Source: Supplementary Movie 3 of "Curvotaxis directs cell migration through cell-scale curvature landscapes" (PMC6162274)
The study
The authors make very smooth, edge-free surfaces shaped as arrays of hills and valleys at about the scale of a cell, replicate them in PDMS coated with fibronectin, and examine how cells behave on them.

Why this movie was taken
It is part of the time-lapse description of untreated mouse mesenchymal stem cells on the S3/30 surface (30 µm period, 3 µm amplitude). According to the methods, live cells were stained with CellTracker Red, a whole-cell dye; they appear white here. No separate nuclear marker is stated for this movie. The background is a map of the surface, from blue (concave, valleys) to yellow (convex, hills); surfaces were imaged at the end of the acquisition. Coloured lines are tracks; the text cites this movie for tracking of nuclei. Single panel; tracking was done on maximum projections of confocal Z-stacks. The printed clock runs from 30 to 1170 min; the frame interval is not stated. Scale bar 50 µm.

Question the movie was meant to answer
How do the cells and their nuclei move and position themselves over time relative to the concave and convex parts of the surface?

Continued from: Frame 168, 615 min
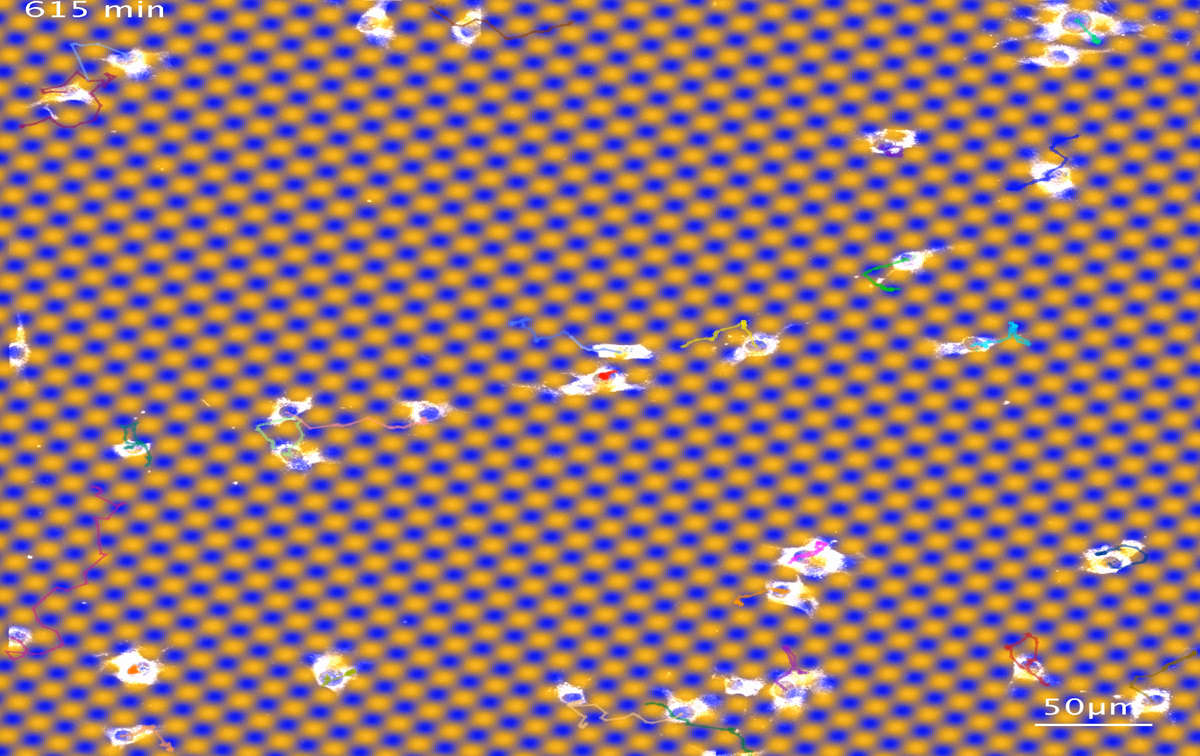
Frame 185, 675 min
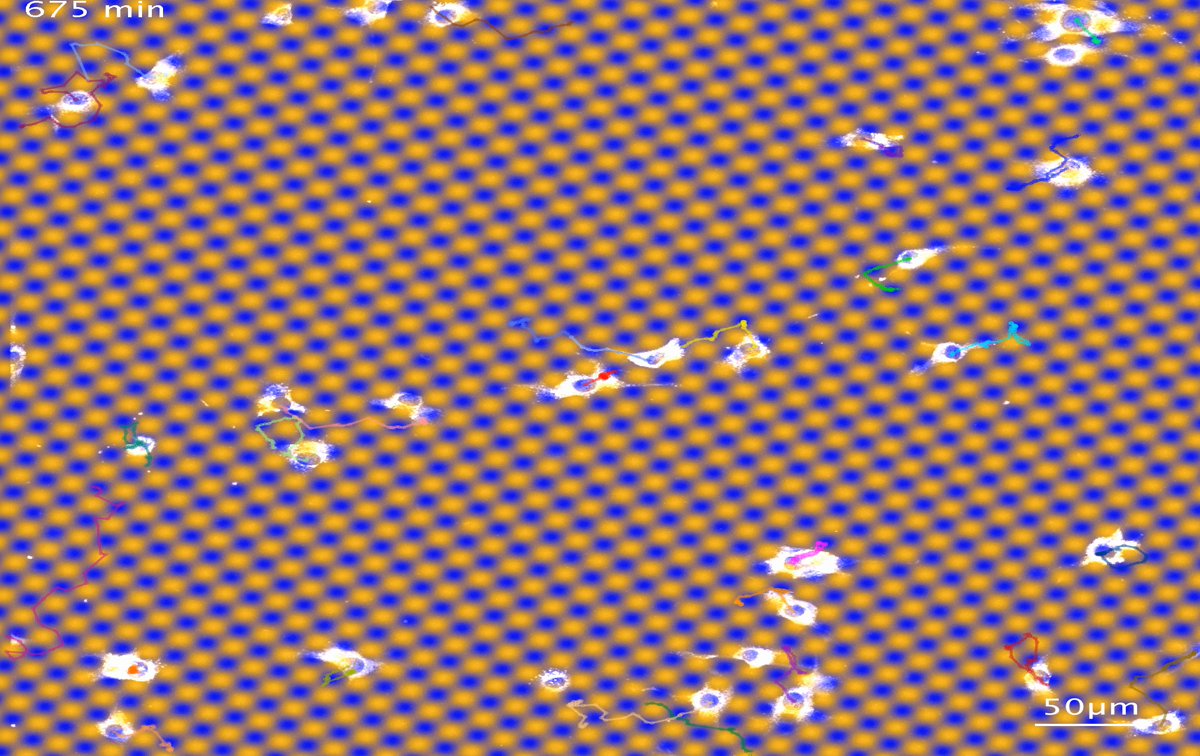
Nuclei that had lagged behind their fronts are now catching up. The cyan-tracked cell pulls its stretched body together by 645 min, bringing its nucleus over the next valley. The nucleus holds there to 675 min while a new process grows, so advance, stop and renewed probing follow in order. The small neighbour of the large bright cell keeps its nucleus on mixed or convex ground until about 660 min, then brings it roughly 17 µm onto concave map by 675 min. Such a late, quick step suggests traction building until rear adhesions yield.

The central elongated cell, whose nucleus had long been held, edges it forward from about 645 min and by 675 min has it over the next valley, about 20 µm on, drawing out a thin tail behind. Even its long stay was therefore reversible.

The stretched daughter of the upper-left division gathers around a nucleus over concave map from about 645 min. Against the bias, the yellow-tracked nucleus drifts back toward convex ground, making its valley stop brief, and the lower of the two cells that parted left of centre shifts its nucleus off concave map onto mixed ground.

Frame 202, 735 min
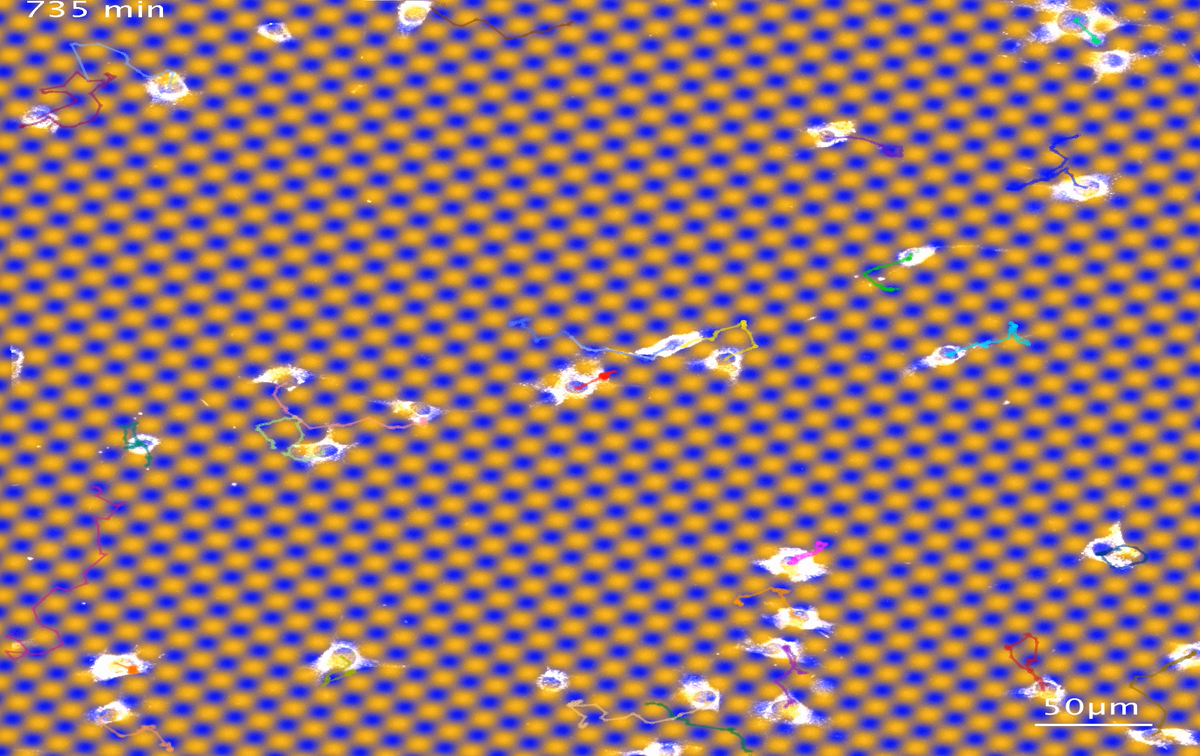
Fronts and rears are now taking turns: cells release old tails as several nuclei settle into valleys. The yellow-tracked nucleus leaves convex ground, moves roughly 17 µm into a neighbouring valley by about 705 min and stays in or beside it to 735 min as its cell reshapes. Its return to the hill was therefore another temporary stop. The lower cell left of centre behaves alike: its nucleus is on mixed ground at 690 min, lies over concave map by 705 min and is held there to 735 min while the cell elongates.

The central elongated cell withdraws its thin tail by about 705 min and broadens around a nucleus that stays over its new valley, probably because rear adhesions released after the nuclear step. The cyan-tracked nucleus also holds while a long process extends ahead and then partly shortens, again separating probing from nuclear advance.

Against a tight hold, the small neighbour of the large bright cell lets its nucleus drift onto mixed ground at the edge of a concave spot. At the upper right, the neighbour slides nearly 40 µm along the large cell, whose nucleus barely moves, so contact alone does not dislodge it.

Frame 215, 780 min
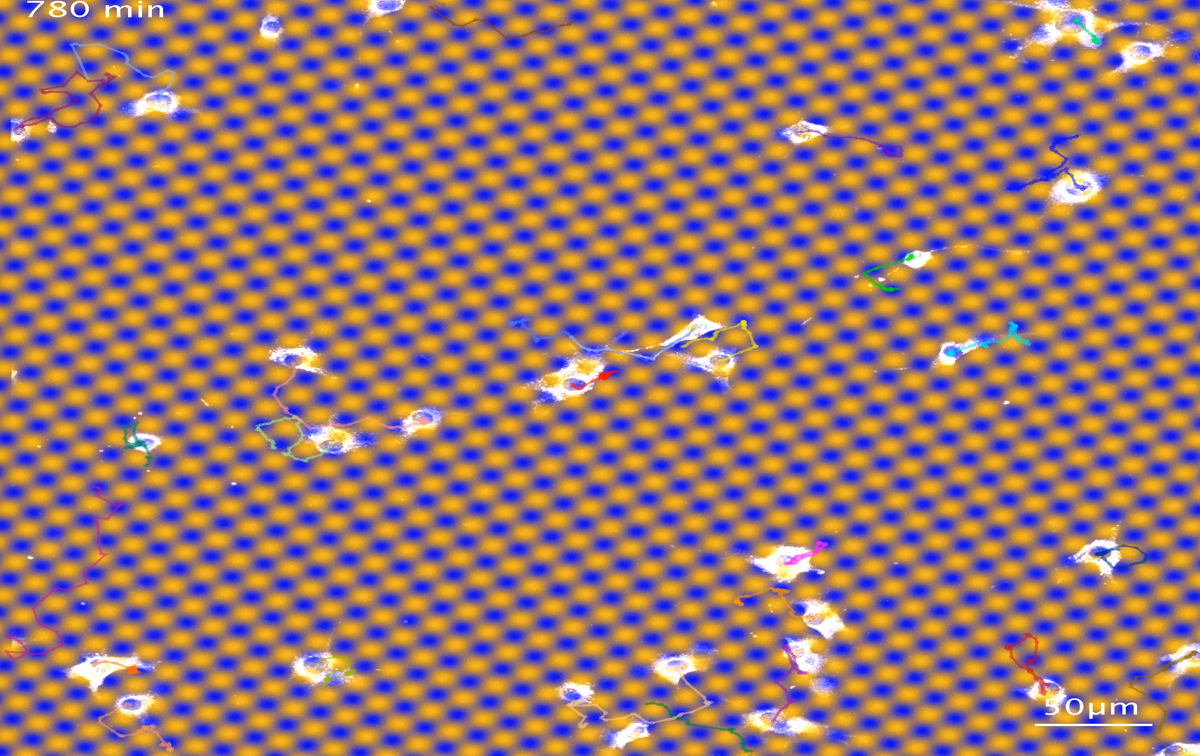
Edge remodelling and nuclear advance separate again. The cyan-tracked cell extends a long leading process until about 765 min, then withdraws it by 780 min, while its nucleus barely leaves its valley. That front probably failed to hold its adhesions, so actomyosin reeled in the arm rather than pulling the nucleus forward. The navy-tracked cell likewise loses an arm around a nucleus still on concave map.

Elsewhere, nuclei do step. The upper-left daughter farther from the edge of the field, and the lower of the two lower-left neighbours, each carry the nucleus roughly 20 µm onto concave map. Near the bottom, a cell gathers into a compact form around 750 min with its nuclear oval still visible, unlike a dividing cell. Its nucleus steps just over 20 µm from one valley to the next in that interval, then moves a further 25 µm onto mixed ground by 780 min.

Against the bias, the small neighbour of the large bright cell moves about 15 µm and has convex or mixed map beneath its nucleus. At the upper right, the neighbour crawls off the large cell, whose nucleus holds, so their contact was transient.

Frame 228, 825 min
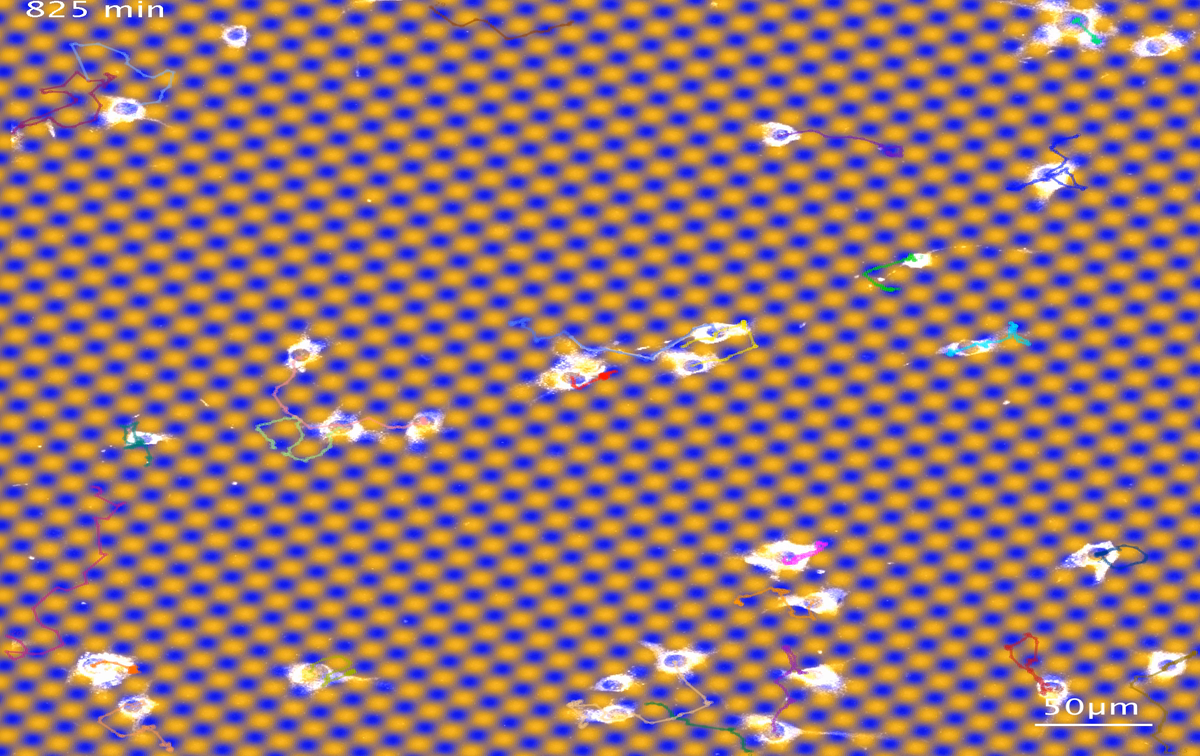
Several nuclei make short, quick steps while their cells repolarise, and the steps run both on and off the valleys. The yellow-tracked cell shows the inward move best: its nucleus is on mixed or convex ground until about 795 min, advances onto concave map by 810 min, and is still there at 825 min, roughly 18 µm on. The small neighbour of the large bright cell also brings its nucleus onto concave map by 810 min as it swings its body onto a new axis, though it is back on mixed ground at 825 min. Traction from a new front probably starts such moves, with lower nuclear compression perhaps slowing them in the valley.

Shape change need not carry the nucleus far. The cyan-tracked cell stretches again around a nearly stationary nucleus, and the large bright cell's nucleus also holds.

Near the bottom, two cells slide past each other, one ending with its nucleus over concave map, so contact does not stop migration. Against the bias, the upper and right-hand cells of the group left of centre leave their valleys: both nuclei lie over concave map at 780 min and over mixed or convex map by 825 min.

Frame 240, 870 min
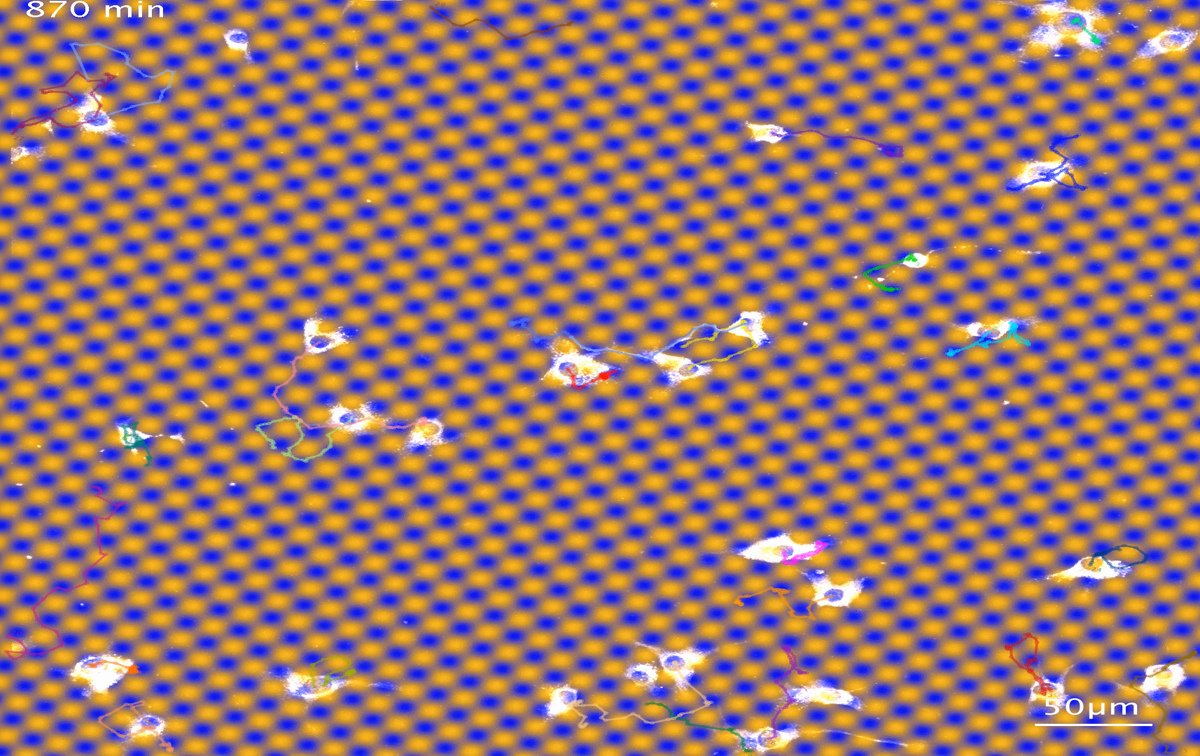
Nuclei follow their cells' new fronts into valleys again. The upper cell of the group left of centre, which had mixed or convex map under its nucleus, carries it about 20 µm onto concave map by 840–855 min and keeps it there to 870 min. The small neighbour of the large bright cell advances a similar distance. As it draws in its rear, its nucleus reaches a clear concave spot by 855 min and pauses. Rear adhesions probably release, letting actomyosin pull the nucleus forward before the valley slows it.

The cyan-tracked cell ends its long hold: it contracts around a nucleus over concave map at 840 min, then re-elongates back along its old path, with the nucleus on mixed ground by 870 min. Valleys are therefore revisited as well as left.

Against the bias, the navy-tracked cell stretches and now shows convex map beneath its nucleus, and the right-hand cell left of centre now sits over a hill. Near the bottom, one cell shortens and travels almost 40 µm away from its neighbours, while another moves into contact with the cell beside it.

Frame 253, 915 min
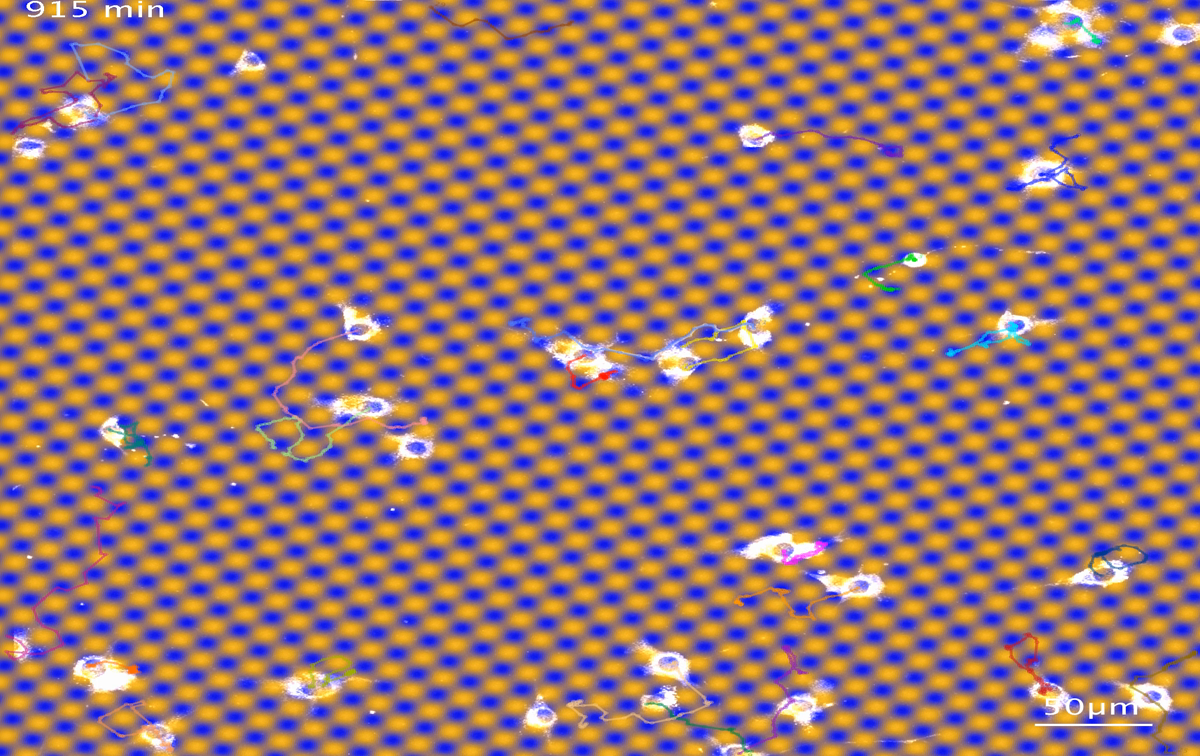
Three nuclei in the group left of centre reach valleys, two by crossing higher ground. The upper cell's nucleus leaves its concave spot, lies over convex map at 885 min, then reaches another valley by 900 min and remains there at 915 min, a move of about 35 µm. The middle cell takes a shorter step with the same sequence. The right-hand nucleus, long a counterexample, stays over convex or mixed map to 900 min, then appears over concave map at 915 min. The brief crossings fit front traction carrying the nucleus over a slope and lower compression slowing it beyond.

The cyan-tracked cell gathers its cytoplasm around a nucleus on concave map by about 900 min and probes ahead again, so its mixed-ground position was transit. The small neighbour of the large bright cell also advances just over 20 µm between concave sites.

The central elongated cell stretches as its nucleus leaves its valley, crosses mixed or convex ground at 900 min and reaches the edge of an adjacent concave spot by 915 min, so this too is a crossing rather than a stay on the hill.

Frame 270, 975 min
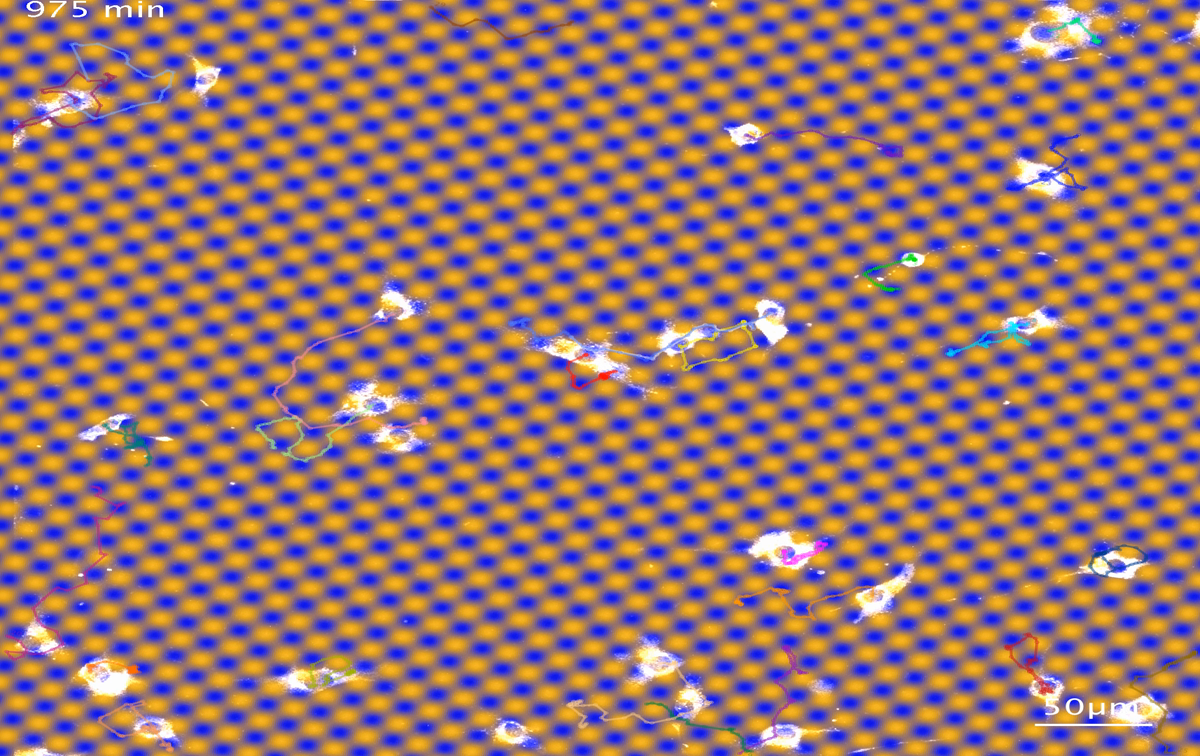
Nuclei enter and leave valleys in the same hour, so concave ground still acts as a temporary resting place. In the yellow-tracked cell, the nucleus begins over convex or mixed ground, lies over concave map by 945 min and remains there to 975 min while the cell lengthens. The navy-tracked nucleus, earlier a counterexample, also advances about 15 µm onto concave map by about 960–975 min as its cell draws in the rear. At the upper right, the large spread cell ends a long hold, carrying its nucleus nearly 30 µm to the adjacent concave spot by 945–960 min. Rear release probably lets actomyosin carry such nuclei onward.

Against the bias, the right-hand cell left of centre gives up its valley: it reverses toward its neighbour, with mixed or convex map beneath the nucleus by 975 min. The large bright cell's small neighbour likewise holds a valley at 930 min, then extends a long arm and shows convex map beneath its nucleus from about 960 min. Competing traction probably pulled both nuclei out. The central elongated cell stretches further with a thin process while its nucleus stays over or beside its new concave spot.

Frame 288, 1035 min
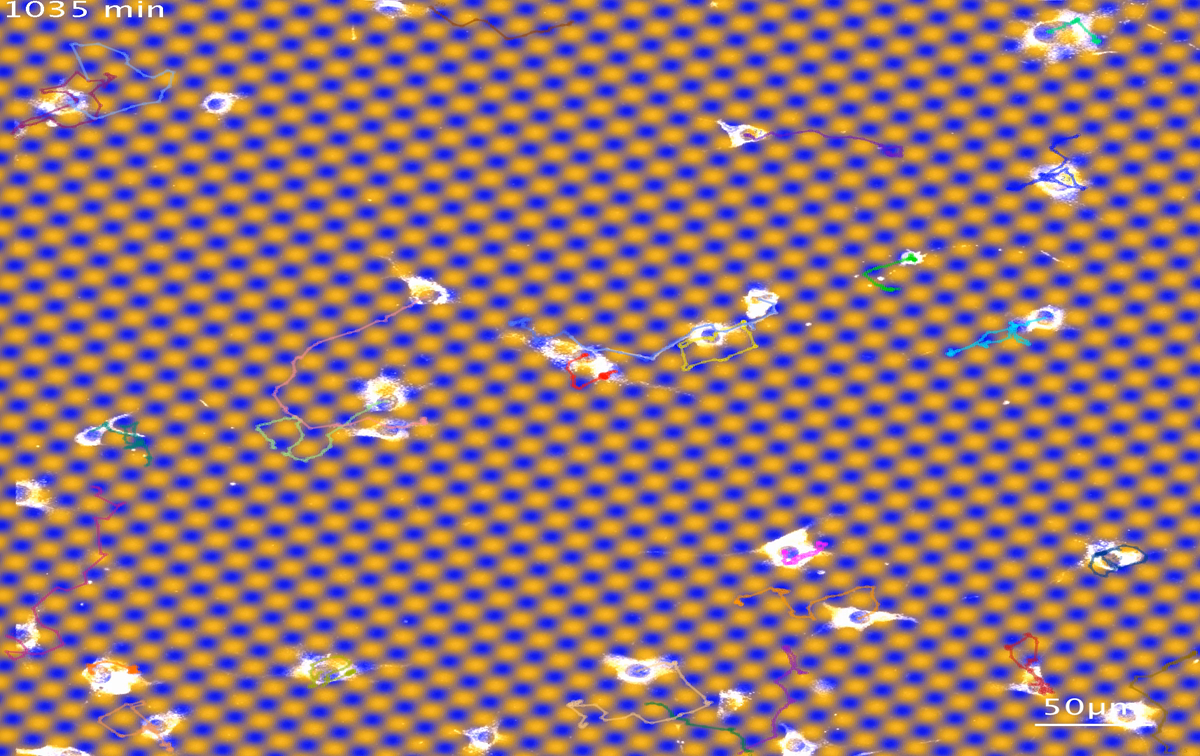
Nuclei are again returning to valleys as their cells repolarise. Near the bottom, the broad cell with convex map beneath its nucleus at 990 min gathers into a compact shape, and its nucleus lies over concave map by 1005 min. It stays over concave ground as the cell stretches along a new axis by 1035 min, so nuclear arrival precedes the new arms. The small neighbour of the large bright cell withdraws its long arm and swings around, bringing its nucleus off the hill by about 25 µm. Its excursion was therefore temporary, probably ended when the arm's adhesions released and actomyosin pulled the body in.

The right-hand nucleus left of centre also returns to concave map by about 1005 min, and the cyan-tracked cell draws together over a valley farther along.

Against the bias, the upper cell left of centre pauses over concave map around 1005 min, then crawls on, with convex map beneath its nucleus at 1035 min. The large bright cell reshapes with little nuclear displacement.

